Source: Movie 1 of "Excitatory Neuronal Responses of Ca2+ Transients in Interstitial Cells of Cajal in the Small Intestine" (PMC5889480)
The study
The authors image calcium transients in interstitial cells of Cajal of the deep muscular plexus (ICC-DMP) in pinned mouse jejunal muscle sheets, and test how enteric motor neurons and their transmitters affect them.

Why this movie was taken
It shows ICC-DMP before, during and after electrical field stimulation of intrinsic nerves (10 Hz; caption says 5 s). GCaMP3, expressed only in ICC (Kit-Cre-GCaMP3 mice), brightens when calcium rises. Nicardipine (100 nM) limits contraction; 60× objective, 33 frames per second, real-time playback, printed clock 0.03 to 29.91 s. Top left: raw recording, one cell masked blue, scale bar 15 µm. Top middle: differentiated and smoothed signal. Top right: thresholded calcium transient particles. Below: space-time map of the masked cell (vertical, position along the cell, bar 50 µm; horizontal, time, bar 2 s). Bottom: active particle area across the field (bar 50 µm²). Yellow box "E.Stim" marks stimulation; by the time bar it looks shorter than 5 s.

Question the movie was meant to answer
Does calcium activity in ICC-DMP change with nerve stimulation, and if so when and where along the cell?

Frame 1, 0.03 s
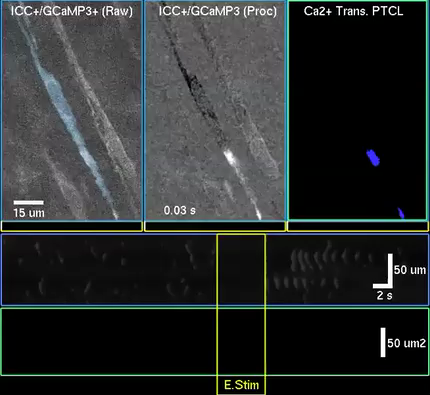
The spindle-shaped cells here are ICC-DMP, interstitial cells lying among the varicosities of enteric motor neurons in the deep muscular plexus. They are not the slow-wave pacemakers, which lie at the myenteric plexus; they pass motor nerve input to the muscle [PMC12678811]. From other work, they release calcium from the endoplasmic reticulum in brief, local bursts. These open Ano1 chloride channels, and the resulting depolarization spreads through gap junctions to smooth muscle, raising its excitability. Excitatory neurons (acetylcholine, tachykinins) promote this release, whereas inhibitory neurons, notably through nitric oxide, suppress it. Field stimulation fires both classes together, so the experiment asks which influence dominates, when, and at which sites in the cell.

At this moment, before stimulation, the masked cell is spontaneously active. GCaMP3 reports two separate calcium rises, one in the tapering part beyond the broad cell body and one farther along the same process, while the broad region between them and the opposite process shows none. The neighbouring ICC has no thresholded event. This patchiness fits independent release sites rather than a cell-wide wave, though one frame cannot exclude a wave in transit.

The space-time map already previews the whole recording: scattered, irregular events first, none visible during stimulation, then repetitive firing at two main regions of the cell. That suggests inhibition followed by rebound or delayed excitation, which the coming frames can test.

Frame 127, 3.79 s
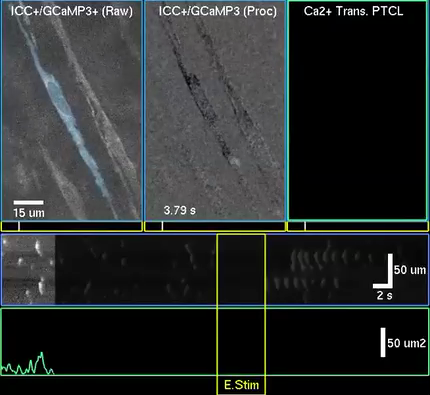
Before any stimulation, the ICC-DMP keep releasing calcium at many sites, each on its own schedule. In the masked cell, one event arises at the edge of the broad body (1.27 s), and a longer one then fills part of the tapering process (2.55 s). The map, whose upper edge corresponds to that process, shows the opposite process firing shortly afterwards while the region between stays quiet. The slight slant of some events suggests short-range spread, but none crosses the cell. This strengthens the independent-site reading.

The neighbouring ICC, or a thin process beside it, also fires, sometimes while the masked cell is quiet (0.61 and 3.12 s). A third ICC fires too: calcium rises in its process from about 2.5 s and crosses threshold by 2.67 s, so for a moment all three cells are active, and active area reaches its peak for this stretch. Chance overlap or weak electrical coupling could produce that coincidence. Area is back at baseline by 3.79 s, when only a faint subthreshold signal remains. Such brief, local rises fit endoplasmic reticulum release, probably through IP3 or ryanodine receptors followed by reuptake. A quiet moment is therefore part of baseline, so inhibition would have to outlast these natural gaps.

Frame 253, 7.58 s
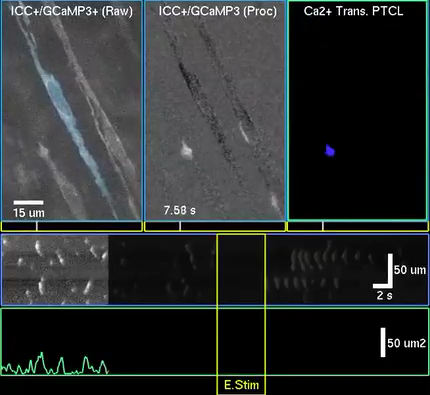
ICC-DMP continue their unstimulated rhythm, with cells firing sometimes alone and sometimes nearly together. Near 5.8-6.2 s, one process of the masked cell and the neighbouring ICC release calcium almost at once, and in each the active zone runs roughly 15 µm in the same direction. At 7.58 s, by contrast, the third ICC fires at the tip of its process while the masked cell has no thresholded event. No shared wave regularly synchronizes this network at rest, but the close pairing at 5.8 s leaves room for weak coupling or common input as well as chance.

Within the masked cell, the opposite process carries calcium bodyward over about 20 µm between 3.9 and 4.4 s. The first process fires alone at 5.06 s. At 6.30 s a strong rise far along the other process coincides with a weaker one at the body's edge. At 6.97 s a strong rise appears at the far end of the first process, or in a strand beside it. Several events slant toward the body, covering about 15–20 µm in about half a second before dying out. Release probably recruits adjacent ER sites by calcium-induced calcium release, then fails before crossing the cell.

Active area peaks at roughly 20–40 µm², with near-silence across the field lasting about a second. Those values set the baseline for judging nerve stimulation.

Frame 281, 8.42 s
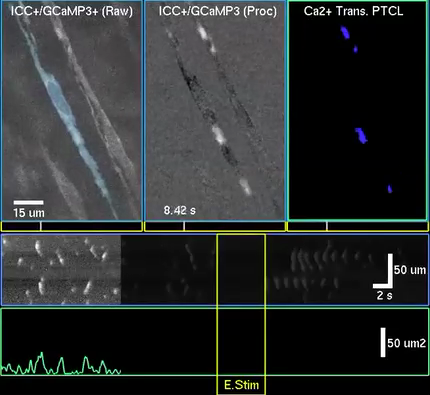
The ICC-DMP are still unstimulated, and their calcium release keeps shifting between cells and between sites within a cell. The third ICC's event is over by 7.82 s. At 8.00 s one process of the masked cell fires while a distant site in the neighbouring ICC also rises, and both have fallen below threshold by 8.30 s. By 8.42 s, two separate sites light up along the masked cell's opposite process, and two more along the neighbour's other process.

The gap between the masked cell's paired sites stays dark, and no front crosses its body, so this looks like separate ER release sites rather than one travelling wave. The near-synchrony between the two cells could be chance or weak electrical coupling; two coincidences cannot separate these.

Each event lasts only a few tenths of a second, as judged from the differentiated signal, suggesting brief release and prompt clearance, probably by SERCA. The field twice falls silent but recovers within about 0.2 s, so brief gaps cannot count as inhibition.

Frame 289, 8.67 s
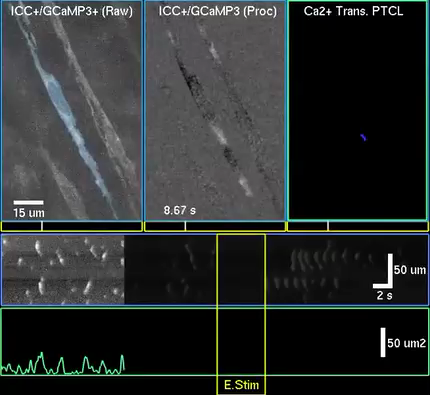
The ICC-DMP have just passed through a brief burst of coincident release, still unstimulated. By 8.54 s both sites in the masked cell's process have grown where they began, and a small third event appears in the opposite process. The roughly 30 µm between the paired sites stays dark, and the map shows two separate marks with no joining streak, strengthening the independent-site reading.

The neighbouring ICC behaves differently: its first site fades as a second, about 10 µm closer to the body, strengthens. This could be short-range calcium-induced release, or two sites firing in succession.

Active area reaches about 35 µm², within the baseline range, so chance overlap can produce peaks this large without nerve stimulation. By 8.67 s only a sliver in the masked cell remains above threshold, but signal lingers at several sites. Release has probably stopped, while clearance is incomplete; the processed signal cannot by itself time SERCA uptake, as I implied earlier.

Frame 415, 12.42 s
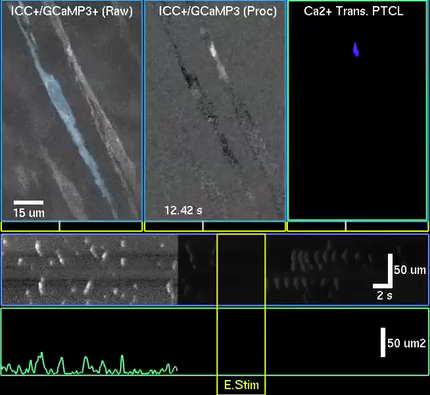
The ICC-DMP drop into a low-activity stretch and then recover, with no stimulation involved. After the 8.5 s burst, active area stays below about 10 µm² for nearly 3 s, yet the cells are not silent: the map shows weak events in the masked cell near 9.3 and 11.2 s, and the neighbouring ICC fires at the far end of one process (10.57 s). Partial ER depletion or refractory release channels after the burst could explain this, but chance scatter among independent sites could too.

Recovery begins in the processes. By 11.79 s calcium rises along roughly 15–20 µm of the masked cell's process beside its body, while a site in the neighbouring ICC also fires. The map then shows the opposite process firing near 12.1 s with the middle quiet, so no visible wave links them. At 12.42 s the neighbour's process is active.

My one-second estimate of near-silence was too short a yardstick: low activity can last almost as long as the stimulus box, so inhibition must also abolish these small events.

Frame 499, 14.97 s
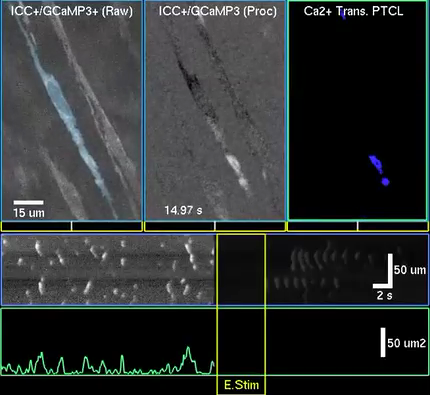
The ICC-DMP reach their strongest spontaneous burst so far, fall quiet, and are releasing calcium again before the stimulus box. At 12.85 s sites fire in all three cells, including the neighbour's broad part. In the masked cell, release begins in one process and at the body's edge; by 13.27 s those sites are off and the opposite process is active over some 20 µm, plus a separate distal site. By 13.70 s only a spot nearer the body remains. The map streak slants bodyward over roughly 40 µm in about 0.6 s, so regenerative recruitment, or sites firing in sequence, can reach about twice as far as in the earlier events.

Active area peaks near 45–50 µm², exceeding my 20–40 µm² baseline. Such overlap could reflect chance, weak coupling, or ongoing excitatory input. The near-silence that follows (14.12–14.54 s) fits refractoriness or partial store depletion, but the same process fires again from about 14.7 s, some 0.4 s before the box, beginning near the body and moving outward by 14.97 s. Stimulation will therefore meet cells capable of release.

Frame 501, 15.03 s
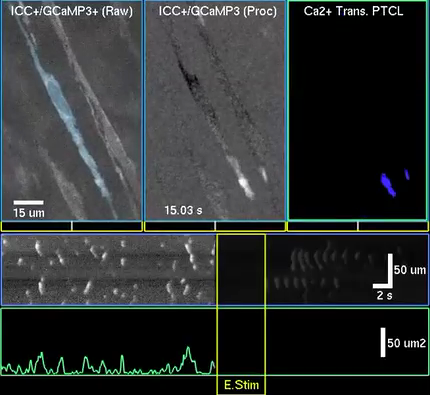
In the last moments before the stimulus box, about 0.1 s away, the masked ICC-DMP is in the middle of a release event. In only 0.06 s, activity in its process shifts away from the body. The nearer site dims but stays above background, while the farther site, already active at 14.97 s, strengthens and extends about 5-7 µm toward the tip. Calcium-induced release could relay activity this way, but the implied speed, roughly 100 µm/s, is fast for a wave recruiting site by site. Overlapping, slightly staggered release from neighbouring ER sites is at least as likely. The outward direction, unlike the earlier bodyward streaks, suggests no fixed direction of spread.

A thin process beside the neighbouring ICC crosses threshold from a faint rise already present, while the neighbour's distal event at the field's edge fades. This is still spontaneous activity, so stimulation will catch release in progress, and any abrupt cutoff must be compared with these events' normal few-tenths-of-a-second lifetime.

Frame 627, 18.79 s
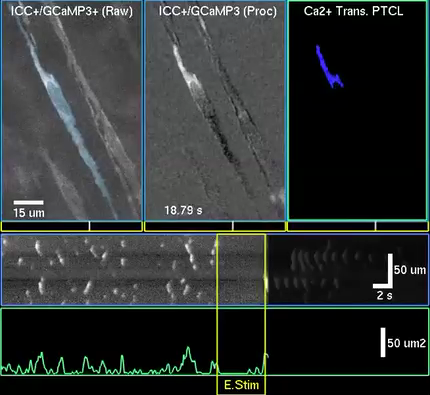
During nerve stimulation the masked ICC-DMP falls silent, so inhibitory input probably dominates while the nerves fire. Its last pre-stimulus event ends at about its normal lifetime, near 15.3 s, and no new event starts for about 3.1 s. In the earlier lull small events persisted; here even those are gone, so release sites are failing to initiate. In other work, nitric oxide suppresses calcium transients in small-intestinal ICC, and in colonic ICC it acts through guanylyl cyclase [PMC6416298], but nothing here identifies the transmitter.

Suppression is incomplete across the network. The whole field is silent for about 1.9 s, then the neighbouring ICC or the strand beside it fires small events near 17.5 and 18.0 s, and its process fires again from about 18.4 s, all before the box ends. Waning inhibition, uneven innervation or growing excitatory input could explain this escape.

Just before the end of the box the masked cell resumes. Its first release appears at 18.42 s in the near end of the broad body, where it showed no thresholded event before stimulation, then runs outward, so that by 18.79 s calcium fills some 25 µm of the process joining the body. One site alone nearly accounts for an active area of about 35 µm², consistent with rebound from refilled stores or with excitatory transmitter outlasting inhibition.

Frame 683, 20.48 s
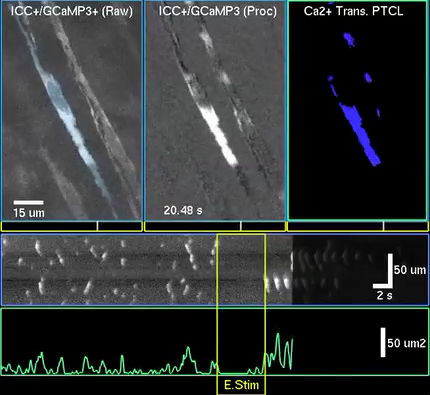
Once nerve stimulation ends, the ICC-DMP shift from sporadic to repetitive, stronger calcium release, so the response has two phases: suppression, then overshoot. The masked cell's process beside its body fires three times at the same place, at intervals of roughly 0.6-0.8 s, a regularity absent at baseline; in the first two beats release clearly starts at the body's edge and runs outward. The neighbouring ICC also fires repeatedly. A first beat in its broad part, near 19.0 s, falls between those of the masked cell, but its process then peaks together with the masked cell's at about 19.4 and 20.1 s, with its broad part following about 0.1 s later. Shared drive or electrical coupling could align them, though two matching beats could also be coincidence. Active area peaks near 70 µm², above every pre-stimulus burst.

Recovery is uneven within the cell. The opposite process stays silent for nearly 2 s after the first site resumes; by 20.48 s calcium fills about 35 µm of it, within 0.3 s of being quiet, suggesting rapid recruitment or near-simultaneous release. The third ICC shows no event.

Repeated firing is more than one discharge of refilled stores would give. Sustained drive is probable: lingering acetylcholine or tachykinin raising IP3 (in other work, both excite these cells that way [PMC12678811]), or prolonged rebound after inhibition. Blockers would be needed to separate them.

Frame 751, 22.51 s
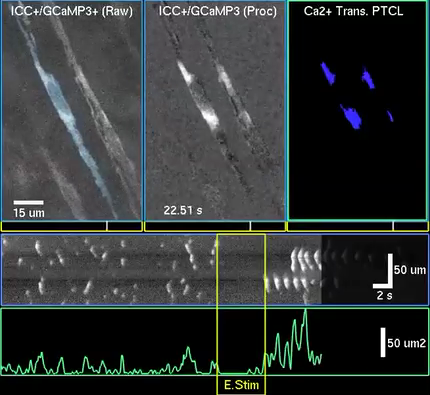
The ICC-DMP network reaches its strongest post-stimulus excitation, then becomes less active while still firing. At 21.48 s calcium rises together in both processes of the masked cell, including a thin distal stretch, and along the neighbouring ICC. Active area peaks near 115 µm², over twice the largest pre-stimulus burst, then falls to roughly 20–35 µm². The third ICC, silent in my last note, fires at 21.85 s, so excitation now reaches all three cells.

The masked cell's late-starting process now repeats every 0.5–0.7 s. Release repeatedly starts mid-process and spreads both ways: about 10 µm outward, and in two cycles (from 21.48 and 22.21 s) about 18 µm to the body's edge some 0.3 s later. Spread in both directions from one place suggests local calcium-induced recruitment from a favoured initiation site, though fixed delays between sites remain possible.

The cell's first process keeps peaking together with the neighbour's process (near 20.7 and 21.4 s), making four matching beats in a row, whereas the two processes of the masked cell itself often fire apart. Pacing is therefore local within a cell, while shared excitatory drive or coupling may align sites in different cells. The smaller area may reflect waning drive, store depletion or lost overlap between sites.

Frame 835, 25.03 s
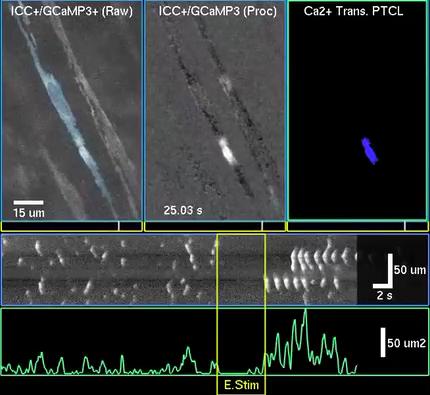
The ICC-DMP are losing their post-stimulus excitation site by site, rather than everywhere at once. At first all three cells take part: at 23.36 s calcium rises in both of the masked cell's processes, along the neighbour and in the third ICC. Active area rebounds to about 65–70 µm², so the dip I noted at 22.51 s was partly a trough between cycles. The field is then silent at 23.79 s, and afterwards a single site, firing at 24.18 and 25.03 s, makes nearly all the signal.

That site lies in the masked cell's late-starting process. Its interval has lengthened to roughly 0.8 s, and release now covers about 14 µm rather than 26 µm one cycle before. The process that resumed first has been silent for over a second, although the map shows it starting about 2 s earlier. Falling IP3 as transmitter clears, or fading rebound, would explain the slowing; the staggered shutdown suggests local limits too, probably store content. The neighbour shows only small or subthreshold rises.

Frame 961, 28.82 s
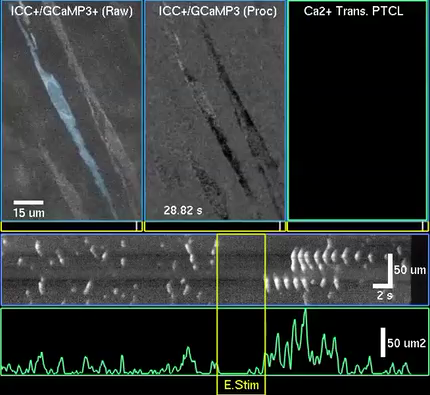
The ICC-DMP return to sporadic, scattered release as the post-stimulus excitation runs out. The masked cell's late-starting process fires once more near 25.9 s, the last strong beat of its regular series. After that the map shows only weaker, less regular events. One pair near 28 s still runs bodyward, from about 85 µm along the cell at 27.9 s to the body's edge by about 28.5 s, so the local firing order outlasts the strong drive.

Elsewhere, release in the neighbour runs some 30 µm along its process toward its body between 25.4 and 26.0 s, while another site in its broad part fires (25.69 s). The third ICC still fires now and then. In the masked cell's process that resumed first, silent above threshold since about 23.7 s, a small event appears at 26.91 s; release then starts at the body's edge at 27.30 s and extends outward by 27.48 s, with a separate distal spot. Its recovery argues against lasting store depletion, though partial refilling remains possible.

Active area peaks at only about 20–35 µm², within the pre-stimulus range, and the silence at 28.82 s resembles normal gaps. This return makes slow drift an unlikely cause of the earlier changes. Probably transmitter has cleared or rebound has faded; one trial without nerve block or antagonists cannot say which.

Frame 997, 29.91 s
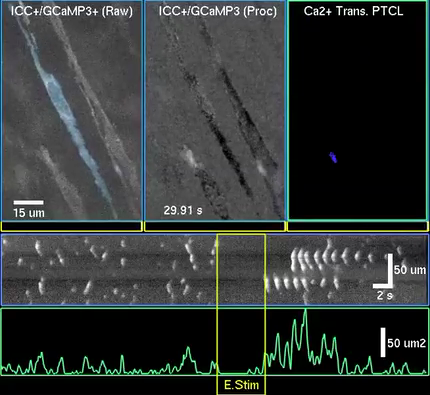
The ICC-DMP end the recording at low, scattered activity, with the post-stimulus excitation spent. After about 0.9 s without a thresholded event, calcium rises in the neighbour's process beyond its body (29.72 s). By 29.91 s that site has faded and the third ICC's tip fires, alongside a weaker, subthreshold rise in or beside the neighbour's other process. Active area reaches only about 5 µm², and different cells fire in turn, as before stimulation.

The masked cell has been silent for roughly 1.3 s. Its pre-stimulus gaps reached nearly 2 s, so this needs no renewed inhibition, though mild store depletion after the overshoot is possible. By contrast, its silence around stimulation lasted about 3.1 s.

The masked cell's suppression reached every site, and its overshoot used the two processes that also fired spontaneously, but not evenly. The strongest firing moved toward the body: body-edge regions that were rarely active before stimulation became among the busiest, and the near end of the broad body, with no thresholded event before, joined in, while the outermost 15–20 µm of the late-starting process fired less often than before. Nerve input therefore probably changes how readily sites release, favouring those near the body, rather than scaling all of them equally. The transmitters responsible remain untested here.

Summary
ICC-DMP release calcium in brief local bursts. From other work, these bursts come from the endoplasmic reticulum and open Ano1 channels, exciting coupled smooth muscle. Before stimulation (0.03-15 s), three cells fired irregularly at scattered sites, and no wave crossed the masked cell; active area reached 45-50 µm² at most. During the stimulus box (about 15.1-18.5 s by the clock), the field fell silent for about 1.9 s. The neighbour then fired weakly near 17.5 and 18.0 s, while the masked cell stayed quiet for about 3.1 s, until just before the end of the box. Excitation followed: one process of the masked cell fired repeatedly from about 18.4 s, starting at the body's edge, the opposite one from about 20.4 s, and active area peaked near 115 µm² around 21.4 s. Firing weakened from about 23.5 s and was sporadic again after about 26 s. Inhibitory transmitter probably dominated first, followed by outlasting excitatory transmitter, rebound or both.

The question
Yes: calcium activity falls during nerve stimulation and overshoots afterwards. The movie shows when and where this happens clearly, but the cause only partly. The 15.03 s frame shows release just before the box; the map and area trace at 22.51 s show the silence and overshoot; 29.91 s shows the return toward baseline. Silence reaches every site in the masked cell. The overshoot uses its two spontaneously active processes but is strongest nearer the body: the body's edges, rarely active before, become among the busiest regions, while the outer part of the late-starting process fires less. One trial without nerve block or antagonists cannot prove neural origin or identify transmitters. By the clock the box lasts 3.4 s, but by the printed 2 s bar nearly 5 s, which agrees with the caption, so absolute durations and speeds may be off by about 1.4-fold. Areas also depend on the scale used: measured against the 15 µm bar, the particles cover over twice the area read from the trace's own bar. Before-and-after comparisons are unaffected.

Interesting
1. The masked cell's two processes resume about 2 s apart, and the first to resume is the first to stop its series (about 23.5 versus 25.9 s). Each may have its own innervation or calcium store. The stagger is clear here; the cause is a guess. Repeat trials with varicosity labelling and an ER calcium sensor would test this.

2. After stimulation, release in the late-starting process repeatedly begins mid-process and spreads both outward and toward the body's edge (21.48-22.51 s). A favoured initiation site may recruit neighbours by calcium-induced release. I am fairly sure of the order, less of the mechanism. Faster imaging, with ryanodine- or IP3-receptor block, could separate relay from fixed delays.

3. After stimulation, the masked cell's first process and the neighbour's process peak together for four beats (about 19.4-21.4 s), while the masked cell's own two processes often fire apart. Shared drive or electrical coupling may align the two cells; similar rates by chance are possible. Gap-junction block and repeated trials would help.

4. The neighbour escapes suppression before the masked cell does (near 17.5 and 18.0 s). Inhibition may wane or be uneven between cells. Confidence is low, from a few small events. Longer trains, repeated trials, and nitric oxide synthase or NK1 block would help.

